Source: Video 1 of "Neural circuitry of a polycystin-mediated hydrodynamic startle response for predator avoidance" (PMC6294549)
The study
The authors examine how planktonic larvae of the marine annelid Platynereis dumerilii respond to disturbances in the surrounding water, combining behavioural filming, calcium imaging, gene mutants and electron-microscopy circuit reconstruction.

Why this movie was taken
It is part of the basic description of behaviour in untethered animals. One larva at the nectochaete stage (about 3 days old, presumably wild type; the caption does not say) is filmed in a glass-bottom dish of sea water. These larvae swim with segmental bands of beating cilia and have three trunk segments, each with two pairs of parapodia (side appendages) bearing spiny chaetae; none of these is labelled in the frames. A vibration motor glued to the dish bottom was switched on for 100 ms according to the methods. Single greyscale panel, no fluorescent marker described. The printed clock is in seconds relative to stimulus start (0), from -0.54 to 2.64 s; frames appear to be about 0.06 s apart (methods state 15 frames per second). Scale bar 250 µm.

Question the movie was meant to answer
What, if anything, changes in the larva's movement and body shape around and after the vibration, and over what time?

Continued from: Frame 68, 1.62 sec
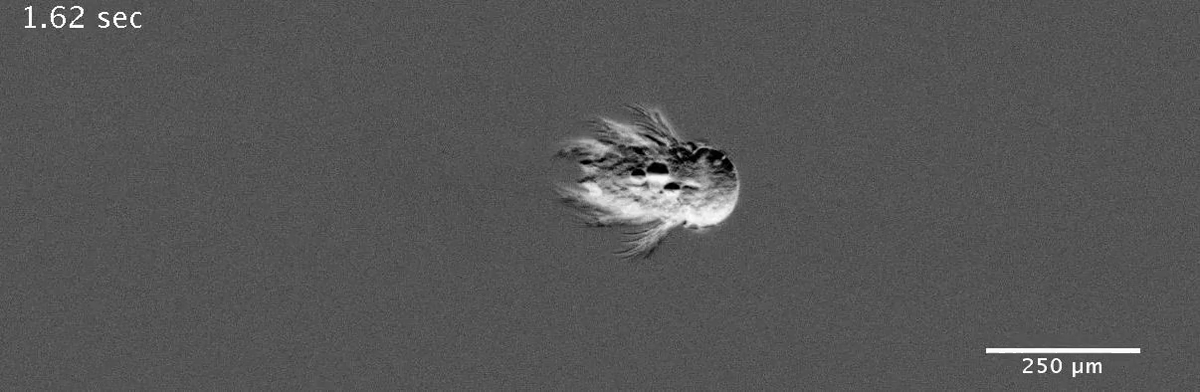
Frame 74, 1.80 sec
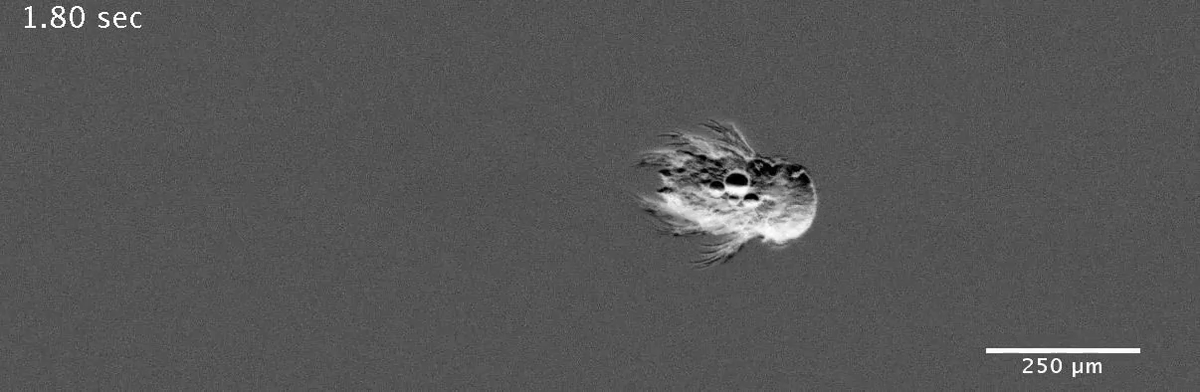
The larva has settled into sustained but still submaximal swimming: its ciliary bands keep supplying thrust without climbing clearly toward the pre-pulse level. It advances about 130 µm in 0.18 s, or roughly 0.7 mm/s, in similar steps (about 44, 46 and 38 µm), so the previous interval's uneven steps did not mark a steady acceleration. The path still runs close to the body axis, as expected for propulsion rather than drift.

The foremost parapodia fold back only slightly, narrowing tip-to-tip width from about 250 to 240 µm. Their remaining spread probably adds drag, although incomplete recovery of ciliary beating could equally limit speed.

Overall length is about 295 µm and head-to-droplet distance stays near 130 µm. The large droplet comes into fuller view, another small one appears beside it, and the dark streak ahead of them fades. Slow roll or pitch best explains these changes and could foreshorten the body slightly, so they do not report muscle length. Parapodial posture still lags locomotion.

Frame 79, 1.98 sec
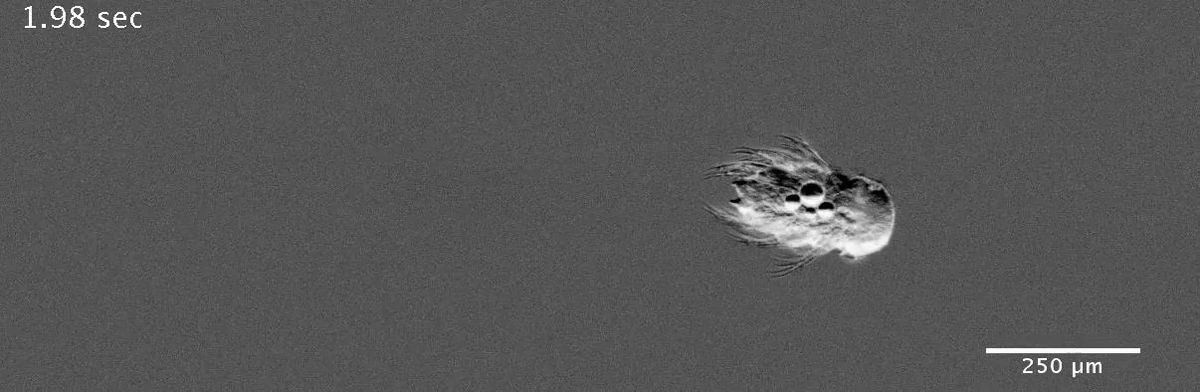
The larva holds its partly recovered swimming while the parapodia keep folding. Its ciliary bands carry it about 127 µm in 0.18 s, again roughly 0.7 mm/s, in steps of about 40, 40 and 47 µm. The longer last step is within the earlier scatter, so a further rise in thrust is not established. The path and body axis now lie some 10–15° off the line on which swimming restarted, a slow curve like the one during cruising rather than a sharp turn.

The foremost chaetal fans lean slightly farther rearward, narrowing tip-to-tip width from about 240 to 230 µm. Overall length rises from about 295 to 310 µm, mainly because the rear chaetae trail farther behind the trunk as they become more aligned with it. The droplets keep nearly the same distance from the trunk's rear edge, and head-to-droplet distance gains at most about 5 µm, close to measurement error and easily produced by a change of pitch. The droplets also keep much the same arrangement, indicating little roll here. Nearly 2 s after the pulse, steady propulsion coexists with residual spreading of the chaetae.

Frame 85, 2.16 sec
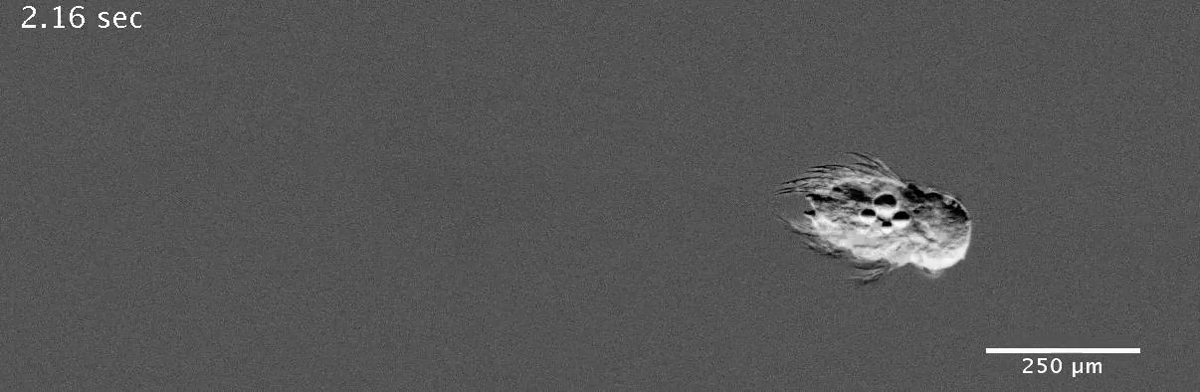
The larva keeps swimming at its partly recovered level, its ciliary bands carrying it about 125 µm in 0.18 s, still roughly 0.7 mm/s. The steps lengthen within the interval (about 35, 42 and 47 µm), but they stay within the recent scatter, so a lasting rise in thrust is not established. The blurred fringe at the rear margin of the head persists, consistent with a beating prototroch, though individual cilia are not resolved.

The foremost parapodia continue their slow return, narrowing tip-to-tip width from about 230 to 215 µm. One foremost fan also looks shorter and softer, and the smallest droplet emerges farther from behind the largest, so slight roll probably contributes to the narrowing. Four droplets are now visible together, matching the four that normal larvae carry, one in each of the large yolk-bearing gut cells (PMC3027123).

Overall length stays near 310 µm, and head-to-droplet and droplet-to-rear distances are unchanged within error, so the trunk shows no change in length while propulsion is sustained.

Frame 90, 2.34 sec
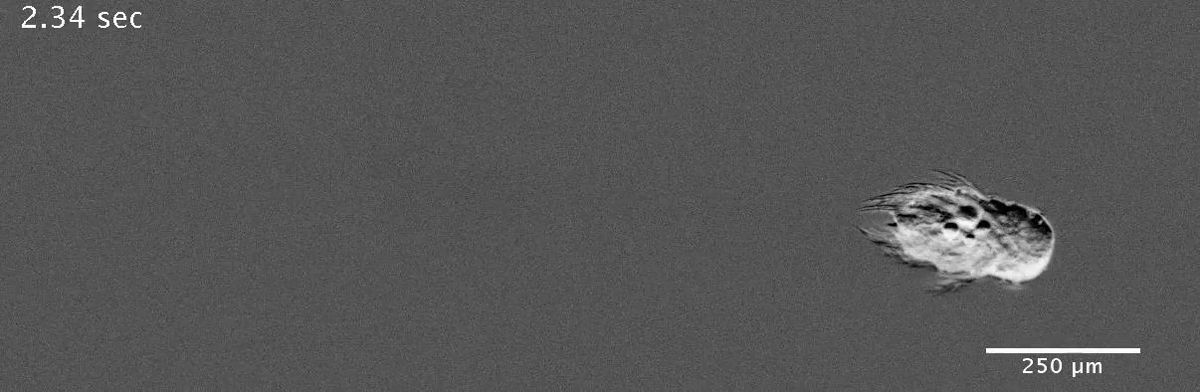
The larva keeps up steady forward swimming and its thrust may be edging upward. Its ciliary bands carry it about 135 µm in 0.18 s, or 0.75 mm/s against the recent 0.7 mm/s. The last step, near 50 µm, approaches the pre-pulse level, but the first two (about 44 and 40 µm) do not, so full recovery is not established. The blurred fringe at the rear margin of the head persists in the same place, modestly supporting beating cilia there.

The parapodial return is slow and nearly complete on some segments: tip-to-tip width falls from about 215 to 200 µm, mostly because one foremost fan lies closer to the flank while its partner barely moves. The large droplet dims and the smaller ones shrink in view, probably from slight roll or tilt, which could contribute to this narrowing.

Overall length is about 315–320 µm, but head-to-droplet and head-to-trunk-rear distances are unchanged within error, so the gain comes from the trailing chaetae rather than from the trunk.

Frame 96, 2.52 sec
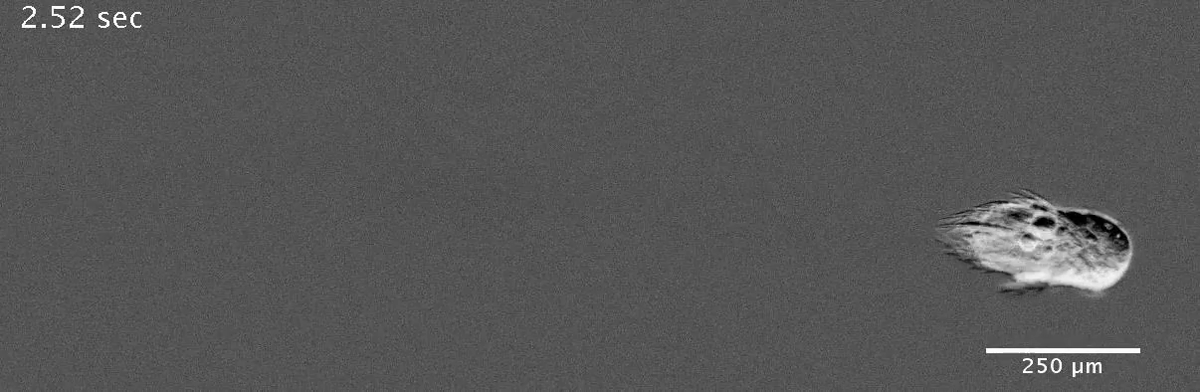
The larva is now close to its streamlined cruising shape, but propulsion has not risen with it. Ciliary bands carry it about 128 µm in 0.18 s, or 0.7 mm/s (steps near 37, 46 and 46 µm), so the possible upturn in thrust noted last time was not sustained.

The parapodia close further. Tip-to-tip width falls from about 200 to 170 µm, mostly in the second half, against 140–155 µm before the pulse. The foremost fan that had barely moved now lies almost parallel to the trunk, and the rear chaetae converge into one tapering tail. Slow roll probably adds to the narrowing, since the small droplets fade and change contrast. The remaining speed deficit could reflect drag from fans not yet fully closed, weaker ciliary beating, or swimming slightly out of the focal plane; this movie cannot separate them.

Overall length (about 320 µm) is near baseline because the chaetae again trail behind; head-to-droplet distance gains no more than about 5 µm, so the trunk itself shows no clear lengthening.

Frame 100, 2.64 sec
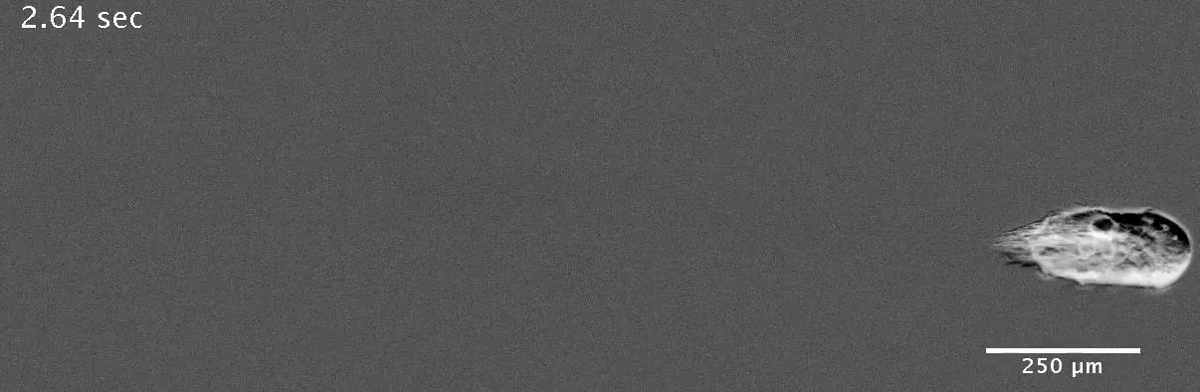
The larva has regained its streamlined shape by the end of the movie, with its parapodia folded back on both flanks. Tip-to-tip width falls from about 170 to 140 µm, matching the pre-pulse value, and the rear chaetae gather into one tapering tail. The large droplet shifts toward one flank and the smaller ones fade, so roll probably adds to the narrowing.

Ciliary thrust now carries it about 98 µm in 0.12 s, roughly 0.8 mm/s (steps near 51 and 47 µm), at the lower end of baseline speeds. The gain accompanies final closure, as reduced drag would predict, although two steps cannot exclude scatter. The body axis and path have also swung back close to the heading the larva had when the pulse arrived.

Overall length is near 320 µm, but head-to-droplet distance is unchanged, so the regained length lies in the trailing chaetae. A 100 ms pulse thus triggered near-standstill and full parapodial erection within about 0.12 s; effective swimming returned around 1 s, while posture took about 2.6 s.

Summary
The larva swims with ciliary bands and shapes its body with trunk and parapodial muscles. Before the pulse it cruised at about 0.95 mm/s with chaetae folded back (-0.54 to -0.06 s). A small change at the rear at 0.00 s is ambiguous because of vibration blur. By 0.06 s headway had fallen sharply and the parapodia were swinging outward on both sides. By 0.12 s forward progress had stopped and chaetal span had risen from about 140 to 340 µm. The larva stayed nearly still, with fans erect, to about 0.36 s.

Ciliary arrest is the likely cause of the stop, although cilia are not resolved and the fans add drag. It is supported by the paper's film of a glued larva, where bead flow stops within about 70 ms of a weak stimulus without any parapodial movement. A fast mechanosensory pathway to both effectors is plausible, but no neurons are visible. The larva crept forward from about 0.5 s, a blurred fringe appeared at the main ciliary band from about 0.7 s, speed jumped at about 1.05 s, and it cruised at 0.7 mm/s from about 1.6 s. Its fans folded gradually, restoring the streamlined shape and about 0.8 mm/s by 2.64 s.

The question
The movie answers the question clearly for movement and parapodial posture in this one larva, and partly for effectors and trunk shape. Swimming gave way to near-standstill with bilateral parapodial erection within 0.06–0.12 s. Effective swimming returned around 1 s, and posture by about 2.6 s. The frames at -0.54, 0.06, 0.12, 0.36, 1.20, 1.80 and 2.64 s show this.

Trunk shortening is not established here. Length fell only modestly, splayed chaetae confound it, and head-to-droplet distance is about 150 µm at both 0.00 and 0.36 s. The startle does include whole-body contraction in other work (PMC9876572), and the glued larva in the companion film shortens by roughly 10% and squares its head during wide elevation. A free larva that rolls and pitches is a poor subject for measuring this. Ciliary arrest is inferred, and latency below one frame is unresolved.

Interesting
1. Swimming recovers before posture. Some Platynereis motor neurons contact both ciliary bands and longitudinal muscles, while others contact cilia only (PMC5531833), so the two effectors could be released by partly separate signals, or muscle may simply relax slowly. The order is fairly certain; the cause is not. High-speed imaging of cilia with calcium imaging of motor neurons and muscles could separate these.

2. The mid-trunk fans fold before the foremost pair (0.36–1.20 s). Segments may receive different motor drive, or their muscles and chaetae may differ mechanically. Confidence is moderate, since roll alters the view. Filming many larvae from two angles and recording each segment's muscle activity would test it.

3. The larva resumes nearly its original heading, without a marked escape turn. Its path later curves by some 10–12° and swings back, much like the slow curve before the pulse. The response may serve defence, with erect chaetae deterring ingestion, more than flight. The heading is clear in this plane, but the function is a guess, and a dish-wide vibration may give no direction to flee. Local water jets from different sides, and predator trials with chaetae trimmed, could test both ideas.

